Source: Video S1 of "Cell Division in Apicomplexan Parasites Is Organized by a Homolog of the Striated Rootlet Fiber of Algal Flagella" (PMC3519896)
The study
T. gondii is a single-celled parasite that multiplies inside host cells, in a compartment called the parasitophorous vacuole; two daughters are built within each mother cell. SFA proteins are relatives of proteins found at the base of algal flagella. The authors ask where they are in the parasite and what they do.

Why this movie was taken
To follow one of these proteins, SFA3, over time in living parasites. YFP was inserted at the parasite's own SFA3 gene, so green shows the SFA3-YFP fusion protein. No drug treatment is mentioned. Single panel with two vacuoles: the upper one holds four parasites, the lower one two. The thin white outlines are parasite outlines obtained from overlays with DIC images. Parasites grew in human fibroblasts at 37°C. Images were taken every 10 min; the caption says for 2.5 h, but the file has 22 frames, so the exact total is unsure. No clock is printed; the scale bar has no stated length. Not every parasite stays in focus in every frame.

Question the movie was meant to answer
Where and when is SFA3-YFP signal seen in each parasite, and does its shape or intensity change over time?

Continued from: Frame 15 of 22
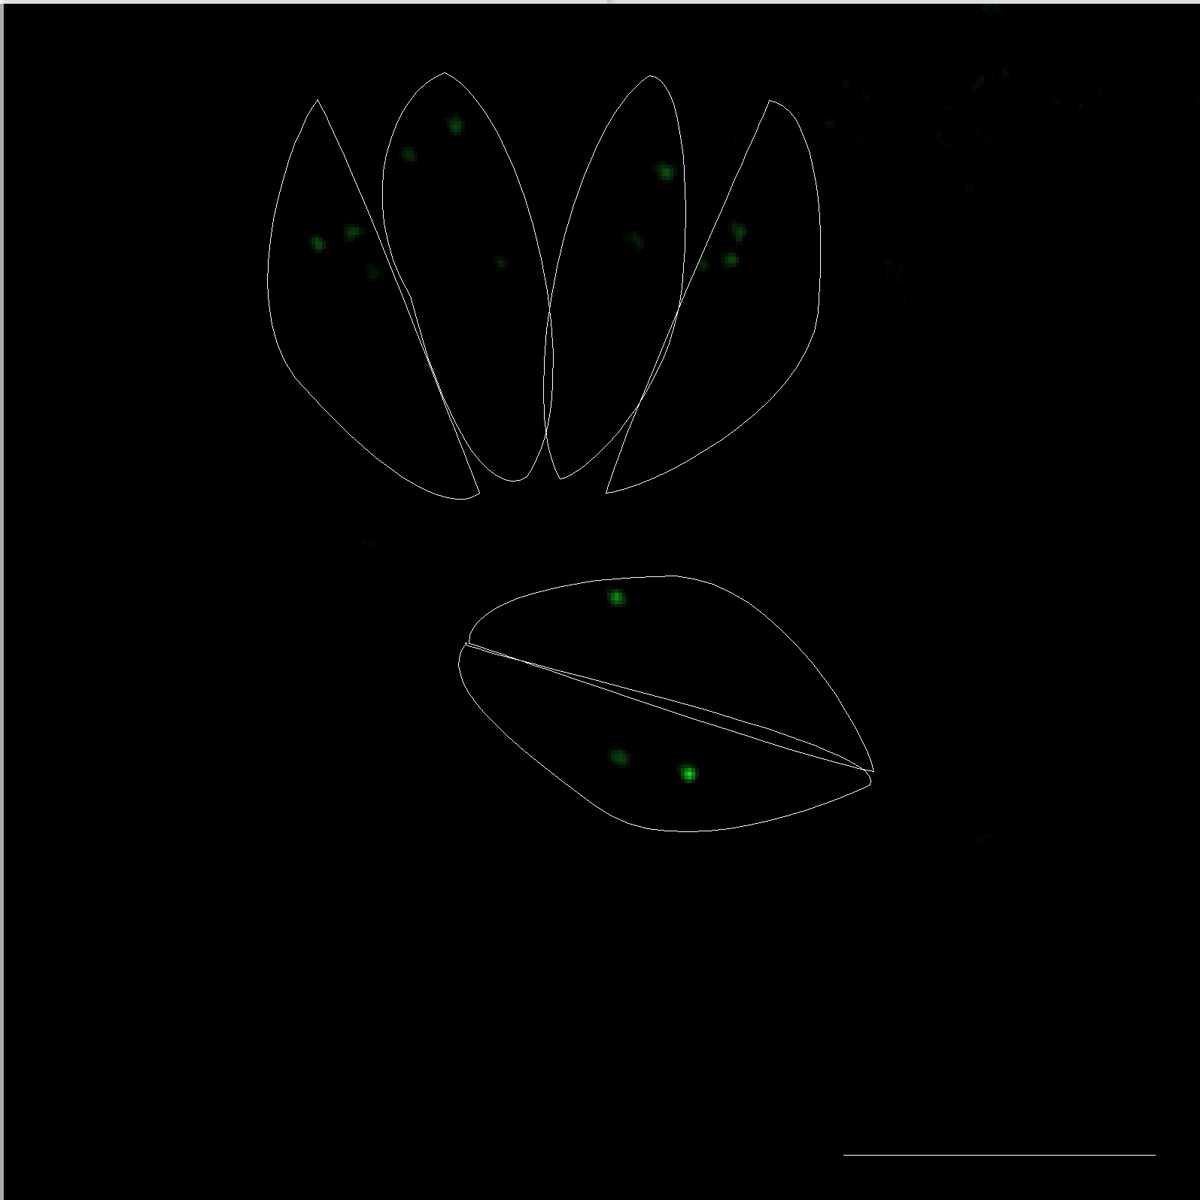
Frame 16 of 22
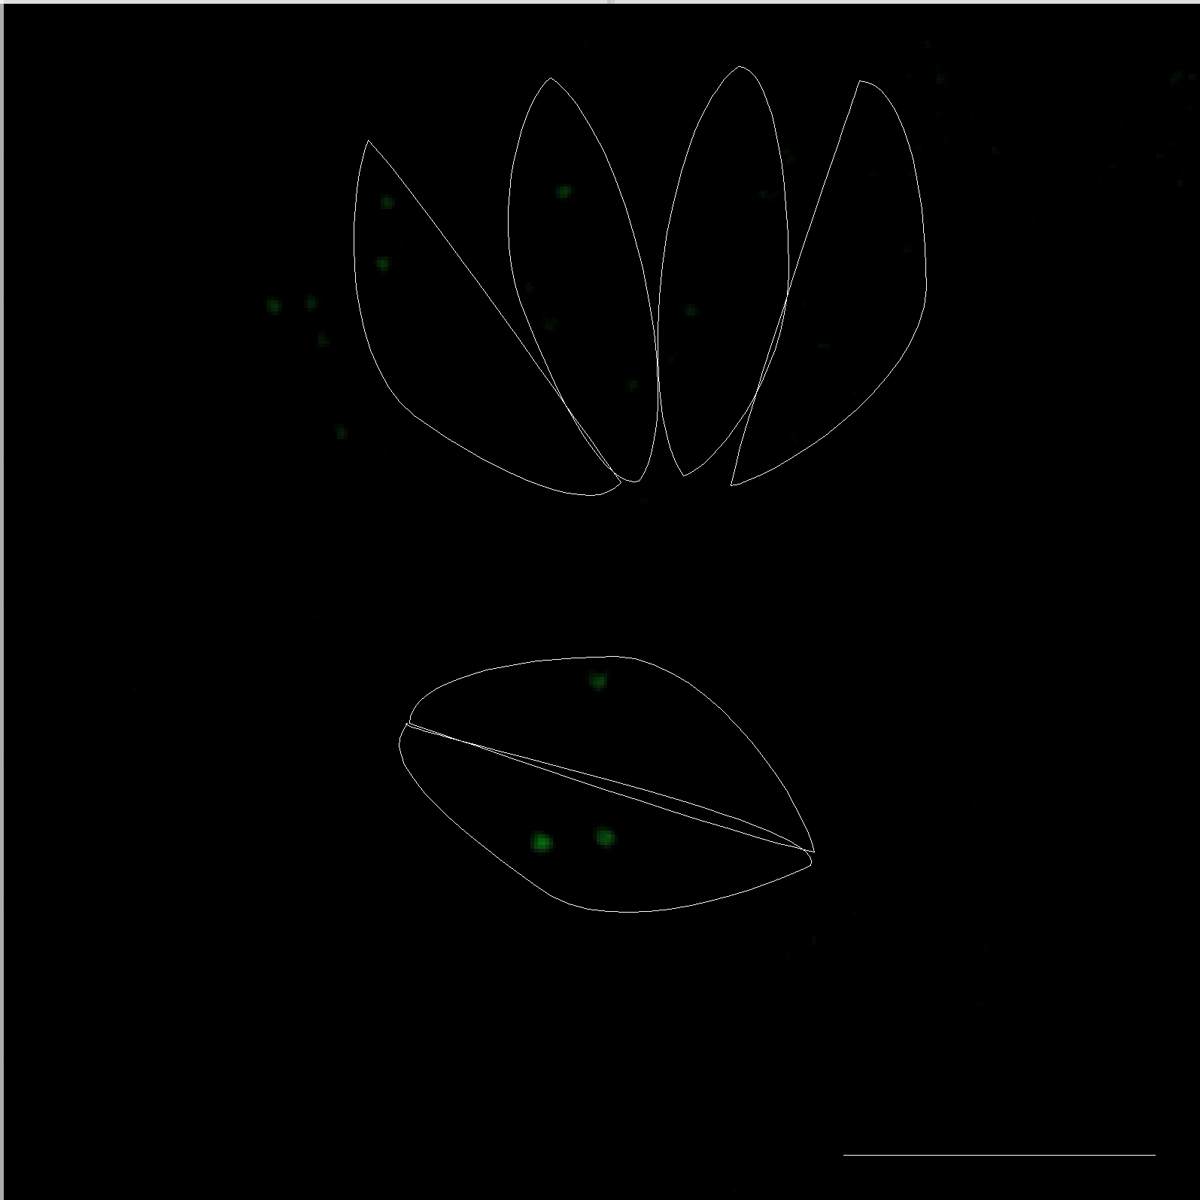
The older sisters' assembled SFA3 has more than halved in summed signal over this interval, extending a decline that has run since frame 8 and strengthening the case for disassembly as their daughters mature. The younger parasites have also dimmed this time, though only by about a fifth, and their foci look slightly blurred, so focus or bleaching contributes and the loss isn't proven.

The older vacuole's outlines no longer fit its signal. One outer sister's three spots lie outside every outline, yet keep nearly the same arrangement and have moved in roughly the same direction as the younger vacuole. A fourth dim spot trails well behind them; it could be a detached piece of fiber or a structure in another plane. I read the two dots in the neighbouring outline as the inner sister's apical pair, not new structures in the outer one. SFA3 probably hasn't been released into the host cell. The faintest spots, in the far outer sister and its inner neighbour, cannot be assigned securely.

In the three-spot sister the doublet hasn't widened further, giving no support for continued fiber lengthening. The younger parasites keep two foci and one, still without fibers; the brighter focus of the pair has switched, as changing depth would cause.

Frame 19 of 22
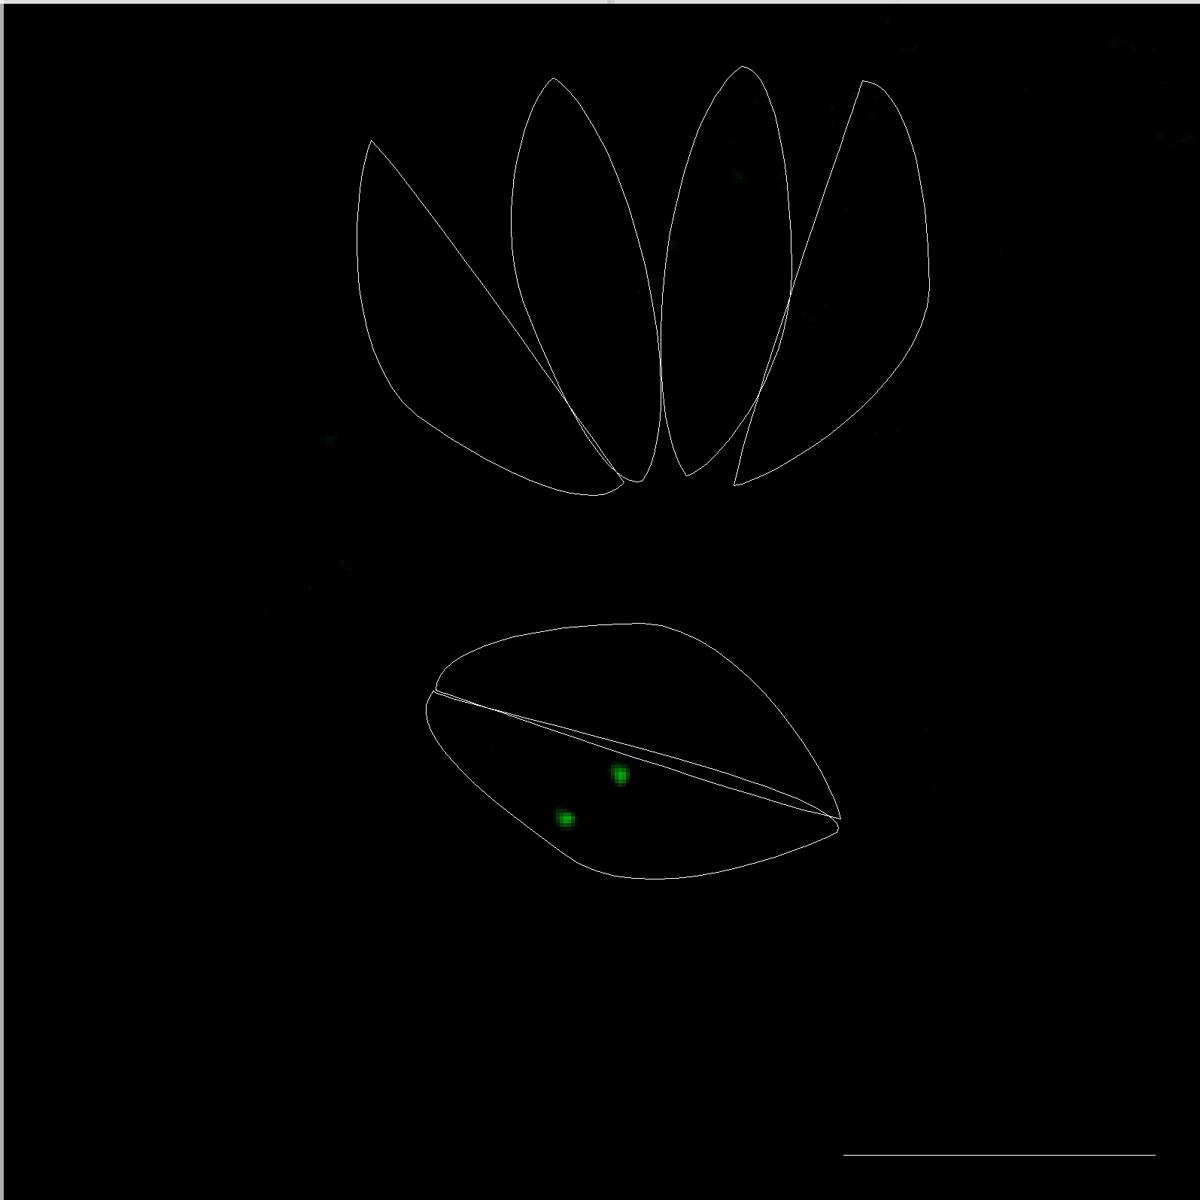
The four older sisters have now lost nearly all visible SFA3, which supports disassembly late in daughter building. Their dots and short fibers faded further over the first 10 min, were almost gone after 20 and have not returned, leaving specks no brighter than background. Because all four fade together after a gradual decline, this looks like cell-cycle-timed removal, probably once the fibers have done their job of starting daughters, though emergence isn't visible here.

The younger vacuole's remaining foci brightened over the same interval, so bleaching alone cannot explain the loss. They also sharpened, and host-cell autofluorescence near the older vacuole became fainter, so a focal shift away from it could still have sped its fading.

Only two compact foci remain in the younger vacuole. Both lie within the lower parasite's outline, so the upper one's focus has apparently vanished. However, after 10 min one of the two lay close to the shared border and looked briefly double. A similar shift would bring it there from either parasite's earlier focus, so it could be the upper parasite's, or two foci overlapping, rather than lasting fiber growth; it then became compact again.

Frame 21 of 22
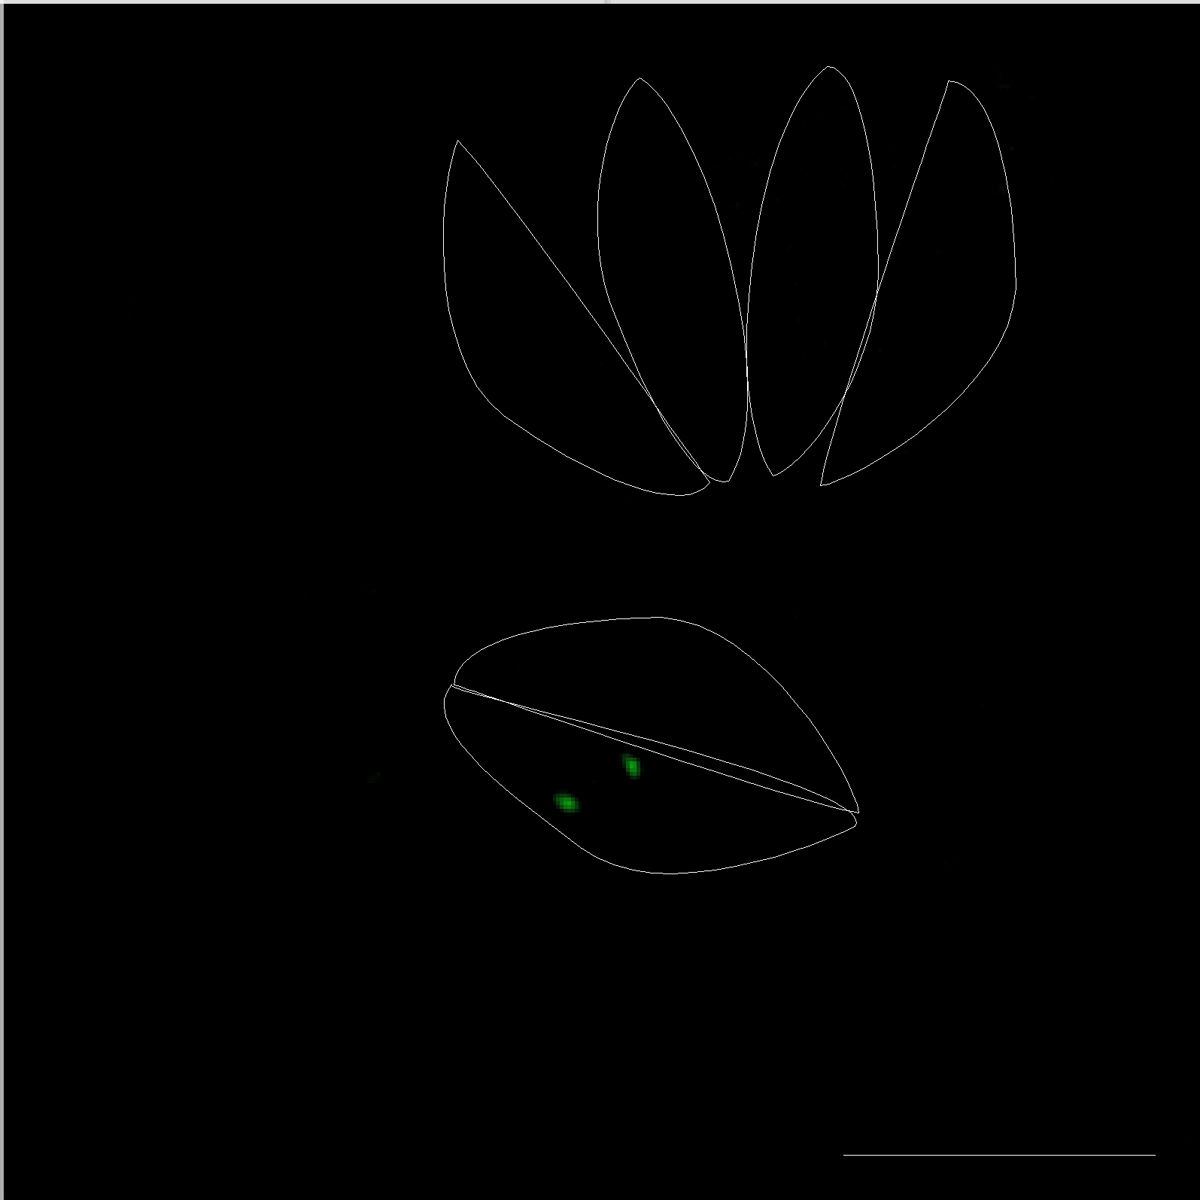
The younger lower parasite may be beginning to draw its SFA3 out into short fibers, as the older sisters did, but the evidence is slight. One focus became oval within 10 min and stayed so, and the other is now oval too. Their long axes differ and form a rough V, as in the older inner sister, so stage drift is an unlikely cause. Each is still only about half the length of the clearest rods in the older vacuole and scarcely longer than its compact dots, so a change of tilt could suffice. The foci keep nearly constant spacing, consistent with one structure per future daughter in a single mother, although sisters moving together would keep it too, so the inner focus could still belong to the upper parasite. The upper parasite shows no SFA3 of its own; focus or earlier loss cannot be separated.

The four older sisters remain without assembled SFA3: one faint speck in their vacuole lasted a single frame. Continued absence while the younger signal persists favours timed disassembly over flicker or general bleaching, although a stable focal offset is not excluded.

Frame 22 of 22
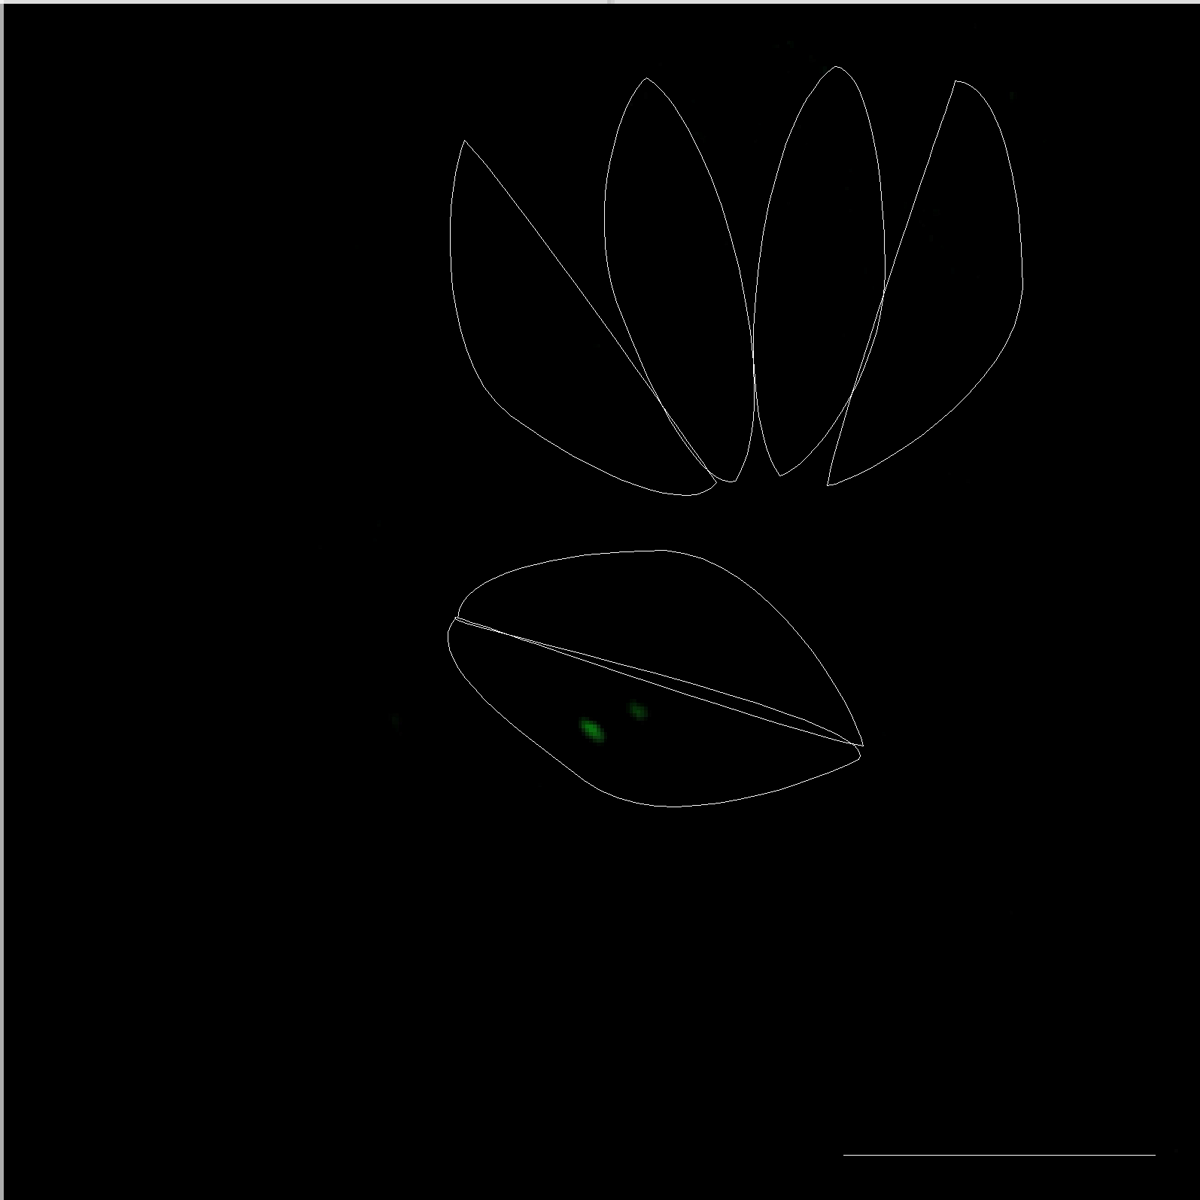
The two remaining SFA3 structures in the younger vacuole, probably both in its lower parasite, persist, and the one farther from the upper sister now looks more like a short rod, slightly longer and narrower than 10 min ago. That supports a dot-to-fiber change, but only modestly. The two long axes now run nearly parallel, so the V I used in frame 21 to argue against stage drift has not lasted, and drift or tilt could add to the elongation. The pair has also closed by about a third, most simply through rotation. Both structures have dimmed, the inner one more, which fits either changing depth or the first loss of protein; the movie ends before these can be separated.

The upper parasite and the four older sisters show no assembled SFA3. In the older vacuole, then, the movie shows paired dots, short fibers, a stage with more than two spots in several mothers, perhaps from fiber breakage, and then disappearance. This suggests a transient role during daughter building, though neither centrosomes nor daughters are marked here.

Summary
*Toxoplasma* builds two daughters inside each mother, and SFA3 behaves here like a temporary structure made once per future daughter. Times assume 10 min per frame; the caption's 2.5 h would shorten them by about 30%. At the start, the parasites held almost no assembled SFA3. By about 10 min (frame 2), the four sisters each had two foci in their probable apical halves, and their summed signal rose about fourfold to a peak near 70 min (frame 8). From about 70–100 min (frames 8–11), several foci lengthened into short rods; from about 100 min many appeared as doublets, giving three or four spots in some mothers. The summed signal fell steadily after its peak, to half by 120 min (frame 13) and a third by 140 min (frame 15). It was almost gone by 170 min (frame 18) and did not return. The other vacuole began later, with four faint specks at 70 min (frame 8) and two clear foci per parasite at 80 min. From 160 min only two foci remained there, probably in one parasite, and at least one was slightly elongated at the end. Other work finds SFA fibers forming after the centrosome splits and extending from it to the daughter's apical end (PMC3519905). That fits the pairing, but neither structure is marked here, nor is daughter emergence visible.

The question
The movie answers this partly. SFA3-YFP appears as two compact foci per parasite, in the probable apical half of the four sisters (frames 2–5) and near mid-length in the younger pair (frames 9–11). In the older vacuole it stays visible for roughly two and a half hours, rising to frame 8 and then declining to background (frames 9–18). Rising or steady younger signal during most of that decline argues against bleaching alone, but not against a focal offset. The change from dots to short rods is best supported in frames 8–11 and only weakly in frames 21–22; tilt could contribute. The movie doesn't establish fiber length, attachment sites, or how SFA3 timing relates to centrosome duplication and daughter growth.

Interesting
1. Four sisters gained and lost SFA3 nearly together, while the neighboring vacuole ran about 70 min later. In other work, sisters in a vacuole exchange cytosol, separate vacuoles do not, and deleting the myosins needed for the connection makes division less synchronous (PMC5477499). A shared soluble signal is therefore plausible here, though inherited timing could also contribute. The offset is fairly secure; its cause is a guess. Comparing SFA3 onset in those mutants would test it.

2. Several sisters showed three or four spots (frames 11–16), and dim spots later lay well behind the apical groups. In another movie of this study, a fiber grew off the marked centrosome, appeared to break, and left a fading speck while the remaining rod shortened. Breakage could explain the extra spots here, but intact fibers with bright ends and dim middles remain possible. Confidence is low. Super-resolution volumes with centrosome and apical markers would distinguish these.

3. The younger pair kept compact foci for about two hours, whereas older sisters showed rods within about an hour. Fiber growth may not follow first assembly by a fixed delay, or depth and tilt may have hidden the younger rods. Confidence is low because of focus. Volume imaging with daughter-cytoskeleton and nuclear markers would test this.

